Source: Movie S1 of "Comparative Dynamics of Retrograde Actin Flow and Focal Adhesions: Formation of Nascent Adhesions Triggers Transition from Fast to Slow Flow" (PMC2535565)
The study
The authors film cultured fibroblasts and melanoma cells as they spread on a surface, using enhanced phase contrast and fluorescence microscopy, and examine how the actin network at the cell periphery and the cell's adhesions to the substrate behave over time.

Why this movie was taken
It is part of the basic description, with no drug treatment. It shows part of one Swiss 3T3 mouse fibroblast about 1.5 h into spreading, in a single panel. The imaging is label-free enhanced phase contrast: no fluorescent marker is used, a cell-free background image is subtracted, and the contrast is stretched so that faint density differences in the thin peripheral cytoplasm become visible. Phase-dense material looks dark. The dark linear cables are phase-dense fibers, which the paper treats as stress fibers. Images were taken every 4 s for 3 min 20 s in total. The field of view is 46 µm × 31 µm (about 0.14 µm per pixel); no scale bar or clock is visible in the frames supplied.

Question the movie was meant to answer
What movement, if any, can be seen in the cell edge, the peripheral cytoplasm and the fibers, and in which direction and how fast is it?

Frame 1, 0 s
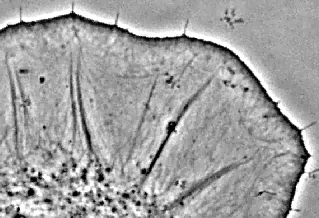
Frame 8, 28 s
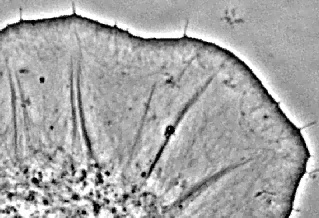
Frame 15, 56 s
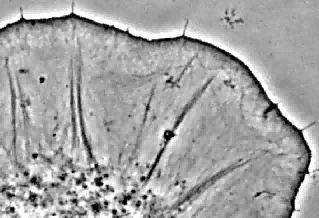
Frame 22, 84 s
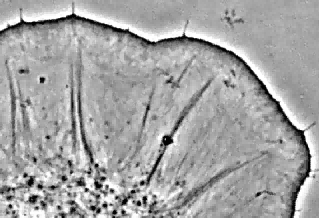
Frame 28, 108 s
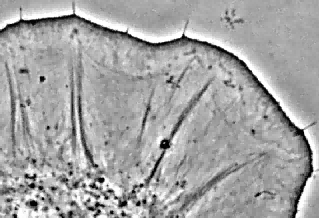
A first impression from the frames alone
The stress fiber lengthens behind a moving mark while its outer tip stays put, as if fed with new actin at the tip. Seen: the dense body moves nearly 6 µm inward along the fiber, while the outer tip shifts by about 1 µm or less. The segment between them grows from about 10 to 14-15 µm and shows no gap or obvious thinning. Established: actin assembly at focal adhesions can elongate fibers. Inference: the fiber is a conveyor that moves at about the lamella's speed and is renewed at a fixed end, rather than a static cable. Sliding of the body along a static fiber, or stretching of the fiber, would look similar. Only one mark makes the case.

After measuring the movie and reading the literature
Stress fiber grows from its fixed outer end
In one spreading fibroblast a thick cable moves inward while its outer end stays almost still, which fits new material joining near that end; the source paper already reports and explains this in the same cell.

What this movie cannot show comes first: it has no actin label, no adhesion marker and no bleaching, so what is added to the fiber, and how, is inferred. It offers one dense body on one fiber in one cell.

The question was whether a thick radial cable in a spreading fibroblast is a fixed rail, an elastic strap, or a belt renewed at its outer end. The observation holds. The dense body travels 5.7 µm in 200 s, about 1.7 µm/min along the cable. The outer end shifts or fades inward by about 1-1.5 µm, and drift is at most 0.14 µm. The stretch between them lengthens by about 4.5 µm. Its total darkness rises 69% while darkness per length is unchanged, although darkness in these images is only a proxy for mass.

A fixed rail is unlikely: faint texture on the cable moves inward at about 1.4 µm/min, and the method recovers planted speeds. Four of six fibers in the cell move clearly by this method, one weakly, and one cannot be read. A strap held at its tip would move slowly near the tip. Three windows along the thick cable instead read the same speed, which happened in none of 48 simulated stretching fibers, and outer halves are no slower than inner halves on three other fibers. Several results warn against certainty. A static component is present, a cruder tracker read lower speeds but proved biased low, a simple model comparison recognized planted stretching only half the time, and one weak fiber looks slower outside than inside. A little stretch or slip near the body remains possible.

In three of four other movies opened, kymographs show by eye the same inward streaming along fibers or behind slower adhesions; the adhesion-free movie offers no comparable cable.

The best explanation, at about 85%, is a cable carried inward by the lamellar flow and extended near its nearly fixed outer end. This is the paper's own finding. For this very cell it states that features along and between radial fibers move at the same velocity while the peripheral ends do not change position (Fig. 1A). Labeled actin and myosin show the same (Fig. 3), and the authors conclude that stress fibers grow at their tips, by assembly or by joining of filaments brought by the flow. Later work showed actin assembly at adhesions of dorsal fibers directly (PMC4714978). Only the dense body as a mark, and its slight excess speed, go unmentioned.

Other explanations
1. Body sliding along a static fiber: about 0.03 as the full explanation. Against: texture moves, no bootstrap resample below 0.5 µm/min. Slight slip is possible: body 1.70 against texture 1.25-1.55.
2. Stretching of a fiber held at its tip: about 0.06 as the main cause. Against: three equal window speeds and a fit margin of 0.078, which no planted stretch reached in 48 runs; constant darkness per length. Caution: simply asking which model fits better is a weak test; it recognized a planted stretch in only 6 of 12 runs, so the 2000-of-2000 bootstrap preference for uniform motion should not be read as strong by itself. Minor stretching, especially near the body, is not excluded.
3. Lateral joining of lamellar filaments along the fiber: about 0.05 as main source; it could hold darkness constant, and its contribution cannot be separated here.
4. Drift or splicing: under 0.01.

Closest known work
PMC2535565 (source, opened): same cell, movie, phenomenon and conclusion; it uses other fibers and labels, not the dense body. PMC4714978 (opened, passages): U2OS dorsal stress fibers elongate by vectorial actin polymerization at focal adhesions, shown by bleaching and photoactivated actin; dorsal-type rate about 0.23 µm/min, slower than here, different cells and labeled actin. It credits Hotulainen and Lappalainen 2006, which I tried and could not open. PMC8610420 (search abstract only): treadmilling stress fibers in Drosophila that grow by adding adhesions; different mode. PMC3312244 (search listing only): review of actin assembly at adhesions. Left as new: only the use of the dense body as a mark and its slight excess speed.

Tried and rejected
A greedy streak tracker gave 0.04-1.2 µm/min on the thick fiber, against my reading. Its control shows it is biased low: planted 1.5 µm/min was read with median 1.38, 0.65 and 0.14 as noise rose; set aside. First straightened strip lost the fiber and was redone. Windows at 9.5-14 µm gave no valid value; in the simpler correlation they read 1.0-1.15, with 0.15 in the second half. The segment inside the body gave inconsistent speeds of 0.15, -0.4 and 1.3. Straight-line kymographs of neighbors gave many near-zero windows; following the ridge resolved 3 of 5. The fitted velocity gradient hit the edge of its searched range. With strong static background, planted uniform motion is itself often missed (2 of 16).

